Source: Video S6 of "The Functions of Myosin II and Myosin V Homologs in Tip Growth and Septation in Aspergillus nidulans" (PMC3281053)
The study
The authors delete or fluorescently tag two myosin genes of the filamentous fungus Aspergillus nidulans, myoB (myosin II) and myoE (myosin V), and use live imaging to ask what each does in hyphal growth and septum formation.

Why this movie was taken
It is the control for a matching movie of a strain lacking myoE. The strain here is myoE+ (it has the normal myosin V gene), with no drug or photobleaching mentioned. It expresses GFP fused to SynA, a synaptobrevin homolog (v-SNARE) that the authors use as a marker for exocytic vesicles and endosomes. One greyscale panel shows the GFP signal in a living hypha; brighter means more GFP-SynA. Images are of a single focal plane, 0.112 s apart, with 178 frames (about 20 s if every frame is one time point). Playback is slowed almost 9 times. No clock or scale bar is visible in the frames supplied, and the pixel size is not given.

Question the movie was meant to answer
Where is GFP-SynA found in a hypha with normal myosin V, and how does its distribution behave over time?

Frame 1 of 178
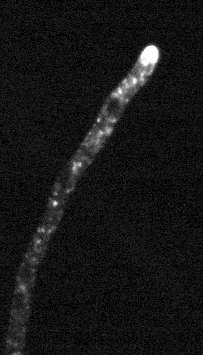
A hypha of *Aspergillus nidulans* grows only at its apex, where secretory vesicles fuse with the plasma membrane and deliver new membrane and wall-building enzymes. SynA, a v-SNARE, rides in those vesicles and helps drive fusion. Work in this and other filamentous fungi indicates that kinesins and dynein carry vesicles and endosomes over long distances on microtubules, while myosin V (MyoE) moves or holds vesicles on actin near the tip. SynA left in the plasma membrane is retrieved by endocytosis just behind the apex and recycled. This myoE+ strain shows the normal balance of these steps, against which loss of MyoE can be judged.

At the start, the hypha is strongly polarized: GFP-SynA is far more concentrated in the apical dome than anywhere else, as expected if vesicles arrive and are held there faster than their SynA is dispersed. The dome is saturated, so a vesicle cluster (Spitzenkörper) cannot be separated from apical membrane. Behind it, SynA marks many puncta and irregular patches, densest in the subapical cytoplasm and sparser farther back; these are probably endosomes, Golgi-related compartments and vesicle groups. Rounded areas that exclude SynA are probably nuclei or vacuoles. One frame cannot show which compartments are moving, or whether the tip is extending.

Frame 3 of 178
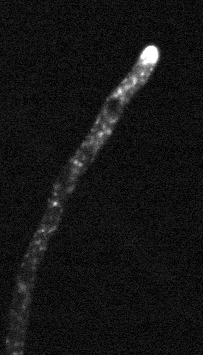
Over about 0.2 s, the SynA compartments behind the tip already split into slow and less stable ones. Several hold their place across all three time points: the bright punctum midway along the hypha, the pair nearer the tip and the larger patches just behind the dome. They are probably tethered, paused or too large to move far, as Golgi-related compartments or endosome clusters might be. Fainter puncta between them rearrange, and one at the cell edge behind the rounded SynA-free area fades and elongates. Motor-driven endosomes in *Aspergillus* can travel a few micrometres per second, so shifts of a fraction of a hyphal width are plausible here, but movement out of the single focal plane would look similar and no directed run can be traced yet.

The apical SynA pool and the SynA-free area persist, so the latter is a real organelle-sized exclusion. Tip extension, usually well under a micrometre per minute to a few, would be undetectable this soon.

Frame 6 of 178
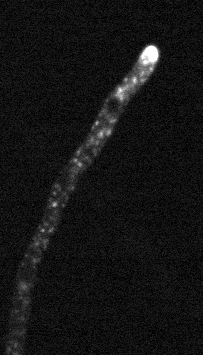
The hypha keeps its SynA polarity while the compartments feeding or recycling through the tip keep reshuffling around slower ones. Over about 0.34 s, the patch just ahead of the SynA-free organelle extends toward the opposite side of the cell as a second bright spot appears beside it and persists. Small carriers may be gathering there, or one compartment may be changing shape or rotating into focus. At the rear of the apical pool, a bright punctum becomes distinct from the saturated dome, so at least this edge contains discrete SynA compartments as well as any labelled membrane. Whether it is a vesicle group arriving or an endosome leaving cannot be told.

Farther back, the midway punctum and the paired puncta barely move, supporting tethering or pausing. The edge punctum behind the SynA-free area is compact and bright again, so its earlier fading was probably a brief focus or shape change rather than loss. No directed long run is clear yet.

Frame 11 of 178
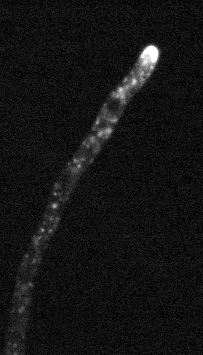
The SynA compartments closest to the SynA-free organelle are rearranging around it, while one farther back makes a short move toward the tip. Over about 0.56 s, the patch ahead of the organelle changes from a compact cluster to a forked shape, with one arm reaching back along the organelle's flank by about 0.3 s and still there at the end. Carriers may be squeezing through the thin cytoplasm between organelle and cell edge, though a membrane compartment bending into focus would look the same.

Behind the organelle, neighbouring compartments look joined into an oblique band, then separate, then joined again, so this is jostling or blur, not evidence of fusion. Farther back, beside the pair of puncta, a compartment at the cell edge shifts tipward by about 0.4 of a hyphal width, roughly 1.5-2 µm/s if the hypha is 2-3 µm wide. That would suit a kinesin-driven carrier, but the path is too short to exclude a neighbour entering focus.

The midway punctum remains in place, now for over a second, strengthening the case for tethering or a long pause. The punctum behind the dome persists as a fainter spot at the cell edge, so whether it is arriving or leaving remains unknown.

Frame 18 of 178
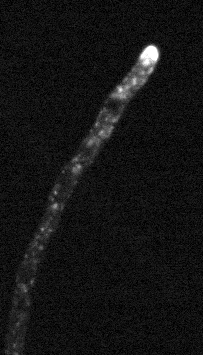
The hypha keeps SynA compartments moving in short steps both ways while others stay paused. At the cell edge just behind the dome, the punctum that had been faint sharpens early in this 0.78 s interval, peaks near 0.56 s, then fades into an elongated patch, having hardly moved. In *A. nidulans*, endocytosis is concentrated in a subapical collar near here, so it could be SynA being retrieved, but actin stays in those endocytic patches for 12-14 s (PMC12422587), so a paused endosome or a vesicle crossing the focal plane is at least as likely.

Well behind the SynA-free organelle, one edge compartment continues tipward by about 0.4 of a hyphal width, while another leaves the pair of puncta, moves rearward by about 0.6 of a width in 0.7 s and stops at the cell edge. Opposite directions along the same cortex suit kinesin and dynein sharing microtubules there, though neither motor is labelled.

Ahead of the organelle, the forked patch loses its rearward arm within about 0.45 s, leaving a bright spot that holds its place. The midway punctum has now stayed put for about 1.9 s, and tip extension remains undetected.

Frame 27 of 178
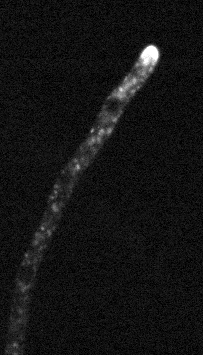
The hypha now exports a SynA compartment from just behind the dome. The punctum paused at the cell edge there leaves as this 1.0 s interval opens and, faint but traceable, runs rearward along that edge by about 1.4 hyphal widths, roughly 3-4 µm/s if the hypha is 2-3 µm wide. That is faster than is usual for peroxisomes riding early endosomes in *A. nidulans* (1.7 ± 0.8 µm/s, PMC9882315), but it suits a motor on a microtubule. Dynein is the likely motor, because it carries early endosomes away from the tip; cargo and motor are unlabelled, and the middle of the path is dim enough to leave some doubt.

At the opposite edge, behind the SynA-free organelle, a brighter punctum shifts rearward by nearly half a hyphal width in two steps separated by a near stop of about 0.3 s. At about 1 µm/s overall, it is more likely a carrier that pauses than one on an uninterrupted run.

Beside it, compartments again align into an oblique band and then resolve into separate puncta, so they were crowding together rather than stably fusing. The bright spot ahead of the organelle and the midway punctum stay in place, the latter now for about 2.9 s. The apical pool is maintained without detectable tip extension.

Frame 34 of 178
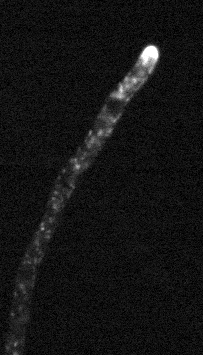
The hypha brings its first rearward SynA traveller up to the SynA-free organelle as a second compartment sets out from the dome. The traveller from behind the dome slows but continues along the same cell edge, covering about 0.6 of a hyphal width in 0.78 s and nearing the organelle's front corner. In the last 0.3 s, an edge signal just behind the dome lengthens and begins to shift rearward, so the apex may be releasing carriers one after another onto the same track.

Ahead of the organelle, the bright spot widens within about 0.2 s into a wedge reaching the cell edge, briefly looks more punctate, then forms a wedge again. Carriers may be crowding where the organelle narrows the passage, or one pliable compartment may be pressed against it.

The opposite-edge punctum that had moved rearward has essentially stopped: it dims, then reappears in nearly the same place. If dynein carries it, it is paused. The midway punctum has persisted for about 3.7 s, favouring tethering.

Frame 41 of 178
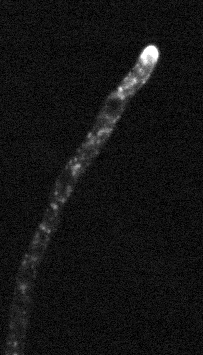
The hypha's second exported SynA compartment is now moving clear of the dome. The edge signal in the subapical region sharpens into a compact punctum by about 0.3 s and runs rearward along the cell edge by a little over half a hyphal width in 0.78 s, roughly 1.4-2.1 µm/s if the hypha is 2-3 µm wide. It dims late without stopping. A compartment that forms in the collar region and then travels away could be an endosome carrying SynA just retrieved from the membrane, but internalization itself is not seen. The first traveller has reached the organelle's front corner and cannot be followed past it.

At the opposite edge, well behind the organelle, a punctum that had been parked for about 2 s starts toward the tip, moving about 0.4 of a hyphal width in the last 0.45 s. Paused carriers can therefore restart, here in the direction expected for a kinesin.

Ahead of the organelle, the wedge withdraws from one cell edge and narrows by about 0.3 s, ending as a compact spot with a smaller neighbour, so the crowding there is reversible. The midway punctum persists, now for about 4.5 s, and the apical pool is held with no detectable extension.

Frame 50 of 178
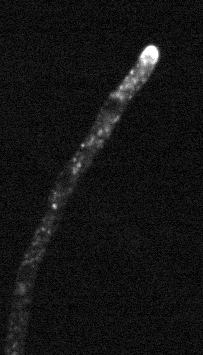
The hypha now carries SynA compartments rearward along both cell edges at once. The second compartment exported from the dome covers about one hyphal width in 1.0 s, roughly 2-3 µm/s if the hypha is 2-3 µm wide, and reaches the organelle's front corner; it is dim midway but keeps a steady course. Along the opposite edge, behind the organelle, a brighter punctum moves away from the tip by about half a hyphal width, slowing between about 0.3 and 0.45 s, then continuing. Both would suit endosomes carried by dynein, the second with pauses. The compartment that had restarted tipward probably meets this slower one near the end, although its last steps are faint.

Most other compartments rearrange locally. A curved band resolves into separate puncta, and SynA signal again spreads toward the cell edge across the organelle's front face.

At the rear of the dome, a bright body about one hyphal width behind the apex becomes separable from the saturated cap as bleaching lowers the glare. It lies too far back for a typical Spitzenkörper and is more likely an endosome, Golgi-related compartment or vesicle group. The midway punctum brightens without moving, now for about 5.5 s, and the tip shows no detectable extension.

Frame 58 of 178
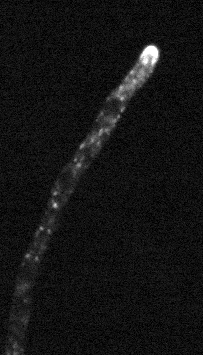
The hypha carries a SynA compartment from the apex into the narrow cytoplasm beside the SynA-free organelle. The traveller that left the dome about 2 s earlier passes the organelle's front corner and moves along its flank, covering about 0.8 of a hyphal width in 0.9 s and brightening beside the organelle by about 0.8 s. If the hypha is 2-3 µm wide, that is roughly 2-3 µm/s, so the narrowing barely slows it. A carrier can therefore enter this passage, probably on a cortical microtubule with dynein as motor. Other puncta line the flank by the end and need not be moving with it.

At the opposite edge, the slower rearward punctum has stopped, and it dims and elongates almost in place. This is about where the tipward compartment was heading, so two compartments may now lie together there.

The midway punctum remains, now for about 6.4 s, and a neighbour toward the tip sharpens beside it. Farther back, two pairs of puncta become distinct, each spanning the cell; without visible paths, arrival and focus change are equally possible. The apical pool holds, without detectable extension.

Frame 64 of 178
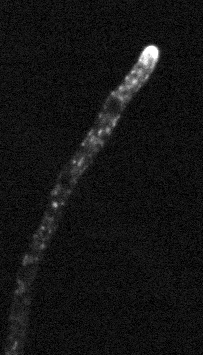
The hypha completes the passage: the SynA traveller from the apex moves along the organelle's flank and emerges behind it. It covers about 0.8 of a hyphal width in 0.67 s, near 2.5-4 µm/s if the hypha is 2-3 µm wide, brightening near 0.45 s as it crosses a punctum that stays at the organelle's rear corner. The flank behind it clears. Long-range rearward transport past the organelle is now directly seen, though dynein and endosomal identity are still inferred.

At the opposite edge, the stopped punctum draws out into a thin cortical line for roughly 0.2-0.3 s and resolves into two. One stays, and the other heads for the tip by about 0.7 of a hyphal width, at roughly 2.5-4 µm/s. Two compartments that had lain together are probably separating, with a kinesin carrying one away, although fission of a single endosome would look alike.

Near the apex, a third compartment leaves the rear of the dome along the travelled edge and covers about 0.6 of a hyphal width by the end. At the organelle's front, the long-lived spot dims as signal builds at the opposite corner. The paired puncta farther back lose their arrangement, unlike the midway punctum, now in place for about 7.1 s. The apical pool persists without detectable extension.

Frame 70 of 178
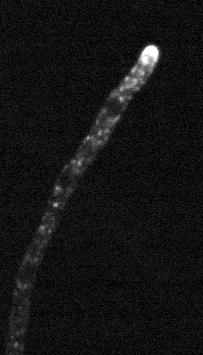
The hypha now runs SynA compartments in both directions at once, on opposite cell edges. Along one edge, the traveller that passed the organelle goes on rearward by about 0.8 of a hyphal width in 0.67 s, slipping past held puncta, while a third compartment from the dome advances by a similar distance well behind it. Both move at roughly 2-3.5 µm/s if the hypha is 2-3 µm wide, so this side of the cell acts as a rearward track, probably a cortical microtubule used by dynein.

Along the other edge, the compartment that had just separated continues tipward by about 0.7 of a hyphal width at a similar speed. The one it left behind also turns tipward, holding for about 0.3 s and then shifting by about 0.4 of a width. Having earlier moved rearward, this second compartment has reversed, as endosomes with both dynein and kinesin-3 are known to do.

Behind them, the cytoplasm clears to a second SynA-poor region, perhaps another nucleus or vacuole coming into view. A compact spot settles on the organelle's front face. The midway punctum persists at about 7.7 s, and the apical pool shows no detectable extension.

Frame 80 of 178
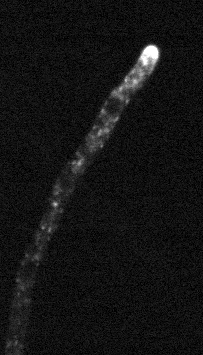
The hypha keeps its two tipward SynA compartments going on the edge where they separated. The faster one covers about half a hyphal width in 0.5 s and then parks at the organelle's rear corner for the rest of this 1.1 s interval. The slower one holds for about 0.4 s, then advances by about 0.6 of a width. Run, pause and restart within a second is typical of motor-driven endosomes, so kinesin is plausible here.

On the opposite edge, the long rearward traveller fades among compartments by about 0.2 s, having come some four and a half hyphal widths from the dome. The third compartment from the dome heads for the organelle's front corner but grows faint. Farther back, another compartment runs rearward past the midway punctum by more than one hyphal width, so traffic is not confined to the tip.

Between dome and organelle, a punctum becomes prominent by about 0.2 s, dims briefly, then is bright again in almost the same place, suggesting a paused compartment changing focus. On the organelle's front face, the compact spot spreads and fades. The midway punctum has now lasted about 8.9 s, and the apical pool persists without detectable extension.

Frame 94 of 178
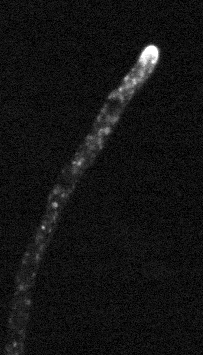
The hypha now passes a SynA compartment toward the tip through the narrow cytoplasm beside the SynA-free organelle. The compartment parked at the organelle's rear corner restarts and moves forward along its flank by about 0.6 of a hyphal width over the first second, roughly 1-2 µm/s if the hypha is 2-3 µm wide. As it does so the signal there is drawn into a line near 0.2 s and into a longer cortical line near 0.8 s, which would suit an elongated carrier on a cortical microtubule; it cannot be followed beyond the organelle. Another line near 1.3 s has no traceable direction. Rearward passage was seen earlier on the other flank, so cytoplasm on both sides of the organelle is open to traffic.

The slower tipward compartment behind the organelle does the opposite: it stops by about 0.4 s, turns, and goes rearward by about half a hyphal width before pausing. Such a reversal is expected if dynein takes over from kinesin-3 on one endosome.

Behind the organelle, separate puncta gather into a bright patch at the opposite edge, probably crowding again. At the rear of the dome, the bright body stays in place with a dimmer gap beside it and SynA along the flanks, hinting that part of the pool is plasma membrane. The midway punctum, now at about 10.4 s, holds still, and no tip extension is detectable.

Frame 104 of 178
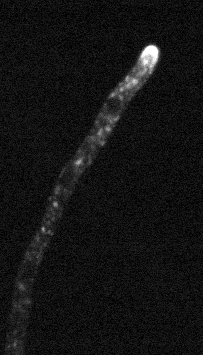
The hypha is mostly holding SynA compartments in place over this 1.1 s, with no run that can be followed. The flank beside the SynA-free organelle where the tipward compartment passed clears early and stays sparse apart from a faint late spot, so passage there comes in bursts. The compartment that had reversed behind the organelle is now parked at the cell edge. The crowded patch beside it loosens into puncta, merges into a band near 0.6 s, then separates again, which fits jostling without stable fusion.

Between organelle and dome, a punctum brightens by about 0.6 s, peaks near 0.8 s and dims almost in place, more like a paused compartment changing focus than a vesicle in transit. Farther back, two neighbouring puncta become one compact spot beside the second SynA-poor region, whose persistence and clearer outline favour a real nucleus or vacuole.

At the rear of the dome, the bright body persists with a dimmer gap around it and SynA along the flanks, as expected if an internal compartment lies between labelled plasma membranes. The midway punctum remains at about 11.5 s, and no tip extension is detectable.

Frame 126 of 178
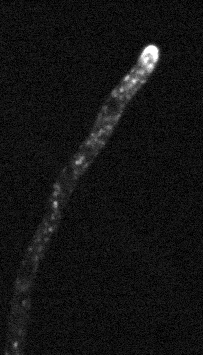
The hypha holds a SynA cluster in place while that cluster changes shape. Lying tipward of the compact midway punctum, where a pair of puncta was seen at the start, it grows a side arm over this 2.5 s interval, looks bent or forked by about 0.8 s, lies as an oblique bar at 1.2-1.7 s, then breaks into lobes without leaving. It is probably a held group of carriers or a pliable endosome or Golgi-related membrane; shifting focus could contribute. The midway punctum itself stays compact and in place, now for about 14 s.

Traffic resumes ahead of the SynA-free organelle. Late in the interval, a faint compartment moves rearward along the cell edge by about half a hyphal width, and a bright punctum separates from the rear flank of the dome on the same side, just as earlier exported compartments did. Beside the organelle, on the other flank, a thin cortical line returns at about 1.2-1.7 s, then fades, with direction unknown.

At the apex, bleaching now shows the body behind the dome more clearly: a bright spot ringed by a dim band, with SynA along the cell edge outside it. That favours plasma-membrane SynA around an internal compartment. No tip extension is detectable.

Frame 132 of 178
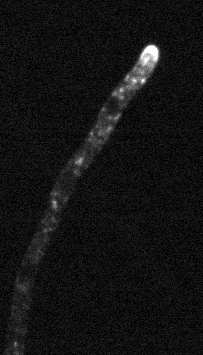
The hypha again exports a SynA compartment from the apex, the brightest so far: it leaves the rear flank of the dome and runs away from the tip along the same cell edge as the earlier ones. It barely moves for the first 0.1 s, then advances in similar steps at every time point, staying compact. It covers roughly 0.8 of a hyphal width in 0.67 s, or about 2.5-3.5 µm/s if the hypha is 2-3 µm wide. That steady speed suits an early endosome carried by dynein on a microtubule, possibly removing SynA retrieved near the tip, though cargo and motor are inferred. A row of focus changes could hardly mimic it. Repeated use of this edge suggests a lasting microtubule or bundle there.

The puncta it passes keep their places, so the cell is not drifting. At the organelle's rear corner, an edge spot brightens by 0.45 s and lengthens without clear travel. The cluster tipward of the midway punctum compacts but stays, and the punctum has now held for about 14.7 s. The body at the rear of the dome and the saturated apical pool both persist.

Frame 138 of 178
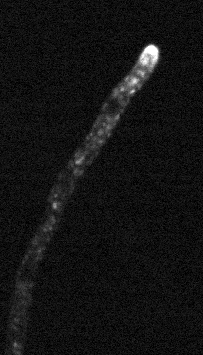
The hypha sustains the rearward run of the bright SynA compartment from the rear of the dome. It keeps moving away from the tip along the same cell edge for all 0.67 s, dimming partway before sharpening again, with one shorter step near 0.55 s. It adds about 0.8 of a hyphal width, roughly 2-3.5 µm/s if the hypha is 2-3 µm wide, and nears the SynA-free organelle's front corner. Processive dynein on one microtubule remains the likeliest carrier, though motor and cargo identity are inferred.

The central spot it passes brightens without moving, while puncta at the organelle's front dim; changing focus or local SynA redistribution could explain both. The edge spot at the organelle's rear corner stays put, showing that fast and held compartments share this cortex. The shape-changing cluster turns back into an oblique bar, with the midway punctum behind it still in place at about 15.3 s. The apical pool and the body behind it persist without detectable extension.

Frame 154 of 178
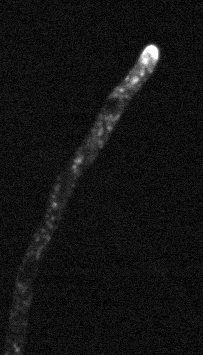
The hypha loses track of its rearward SynA traveller at the SynA-free organelle. The compartment runs on for about 0.55 s along the same edge, covering a little over half a hyphal width to the organelle's front corner, then cannot be followed. It may have entered the narrow flank and left focus, or stopped and blended with its neighbours. An earlier traveller was seen to pass the organelle on this side, so the way was open, but passage of this one is not shown. Another punctum sharpens just behind the organelle by about 0.9 s, but reaching there would need faster travel than before, and it then holds its place until it dims. It is more likely a separate, paused compartment.

The rear-corner edge spot persists, and SynA gathers again as a band across the organelle's front face late on, so local pausing still dominates here. The shape-changing cluster splits into lobes, compacts and elongates without leaving, and the midway punctum behind it has now held for about 17 s. The apical pool is maintained without detectable extension.

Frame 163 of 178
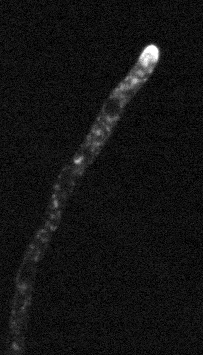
The hypha's SynA compartments just ahead of the SynA-free organelle draw into line, with no run that can be followed. Separate puncta blur together by about 0.3 s, and from roughly 0.6 to 0.8 s an oblique streak about a hyphal width long links the persistent central spot to the organelle's front corner, before turning patchy again. Carriers strung along one microtubule would give this, as would an elongated endosome. The streak runs obliquely across the cell, away from the edge the rearward traveller used, so it does not show that compartment's fate.

Behind the organelle, a central spot strengthens almost in place among puncta that loosely ring a dimmer interior, while the rear-corner edge spot briefly separates from its neighbour and then rejoins a band. Both suit local jostling.

The shape-changing cluster loses its rear lobe and compacts into a short, bright bar by about 0.7 s. Its lobes may have merged, or one left focus. The midway punctum farther back stays compact and is still held after about 18 s. The apical pool remains without detectable extension.

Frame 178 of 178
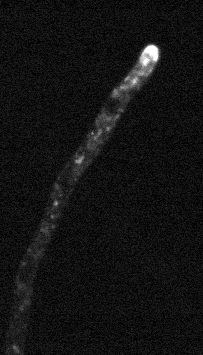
The hypha ends the movie as polarized as it began, now with a SynA compartment heading toward the tip on the edge that exported carriers had used. Starting near the organelle's front corner about 0.3 s in, a faint punctum advances along the cell edge by roughly one and a half hyphal widths in 1.3 s, near 2.5-4 µm/s if the hypha is 2-3 µm wide, and fades as it approaches the dome. Kinesin bringing an endosome or vesicle forward would give this. Its arrival and any fusion are not resolved. Traffic in both directions along one edge fits endosomes switching between dynein and kinesin-3 on shared microtubules.

Across the cell, the streak ahead of the SynA-free organelle briefly re-forms by about 0.2 s, then breaks into puncta by 0.9 s and leaves a bright spot at the organelle's front corner, favouring carriers lining up over one lasting elongated endosome. The shape-changing cluster re-forks after compacting, and both it and the midway punctum behind it have been held for the whole 20 s.

The body at the rear of the dome is still there, too far behind the apex for a typical Spitzenkörper. Apical SynA persists, probably because delivery and recycling balance. Over the movie the apical edge advanced by only about 3% of a hyphal width, too little to tell growth from drift.

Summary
A hypha grows by sending vesicles to its apex; in filamentous fungi, microtubule motors carry vesicles and endosomes far, with myosin V acting on actin near the tip. Here GFP-SynA stayed concentrated in the apical dome for all 20 s, probably because delivery, retention and recycling balance. As bleaching reduced saturation, a persistent bright body about one hyphal width behind the apex became separable from the dome, with SynA along the cell edge outside it. Behind the dome, most compartments jostled or paused around SynA-poor regions, probably nuclei or vacuoles, but a few ran fast in both directions. Four left the rear of the dome along one cell edge, at about 1.9, 3.6, 6.6 and 14 s. The second was followed for four and a half hyphal widths, past the SynA-free organelle, until about 8 s. On the opposite edge, one compartment reversed twice, and another left it and ran tipward past the organelle (6.6-9.7 s). A last one ran tipward at 18.5-19.8 s. Fusion and endocytosis were not resolved. The tip edge advanced by only about 3% of a hyphal width, indistinguishable from drift.

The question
Largely answered for location and movement. GFP-SynA is strongest in the apical dome, probably including its plasma membrane, and also marks puncta and patches along the hypha, densest subapically. The apical pool persists, most compartments rearrange locally or pause, and some travel rearward or tipward at roughly 1-4 µm/s if the hypha is 2-3 µm wide, overlapping peroxisomes that ride early endosomes in *A. nidulans* (1.7 ± 0.8 µm/s, PMC9882315). Other work places SynA in the Spitzenkörper and apical membrane (PMC5880334); saturation hides any boundary between them here. In the matching movie without MyoE, SynA forms a bright apical rim around a much dimmer dome interior while particles still move. The filled dome seen here therefore fits MyoE holding vesicles near the tip, though one hypha of each, possibly displayed differently, cannot prove it. Compartment identity and SynA exchange remain unresolved.

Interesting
1. Successive SynA compartments left the dome along one edge and ran rearward; one carried on past the organelle (3.6-8 s). They could be early endosomes carrying retrieved SynA on dynein. The second and fourth runs are nearly certain, the first and third fainter; identity is not known. Co-image RabA/RabB, and test benomyl or a dynein mutant.

2. On the opposite edge, one compartment moved rearward, stopped, turned tipward, then rearward again, and another separated from it and ran tipward past the organelle (2-10 s). Such reversals suit endosomes using dynein and kinesin-3. The paths are clear, the motors inferred. Test an *uncA* (kinesin-3) mutant.

3. A compact midway punctum and a shape-changing cluster nearer the tip were held for all 20 s, as was the body behind the dome. They may be tethered endosomes or Golgi membrane. Persistence is likely; that each is one object is less certain. Co-image Golgi and endosome markers, with z-stacks, and bleach each site to measure SynA exchange.

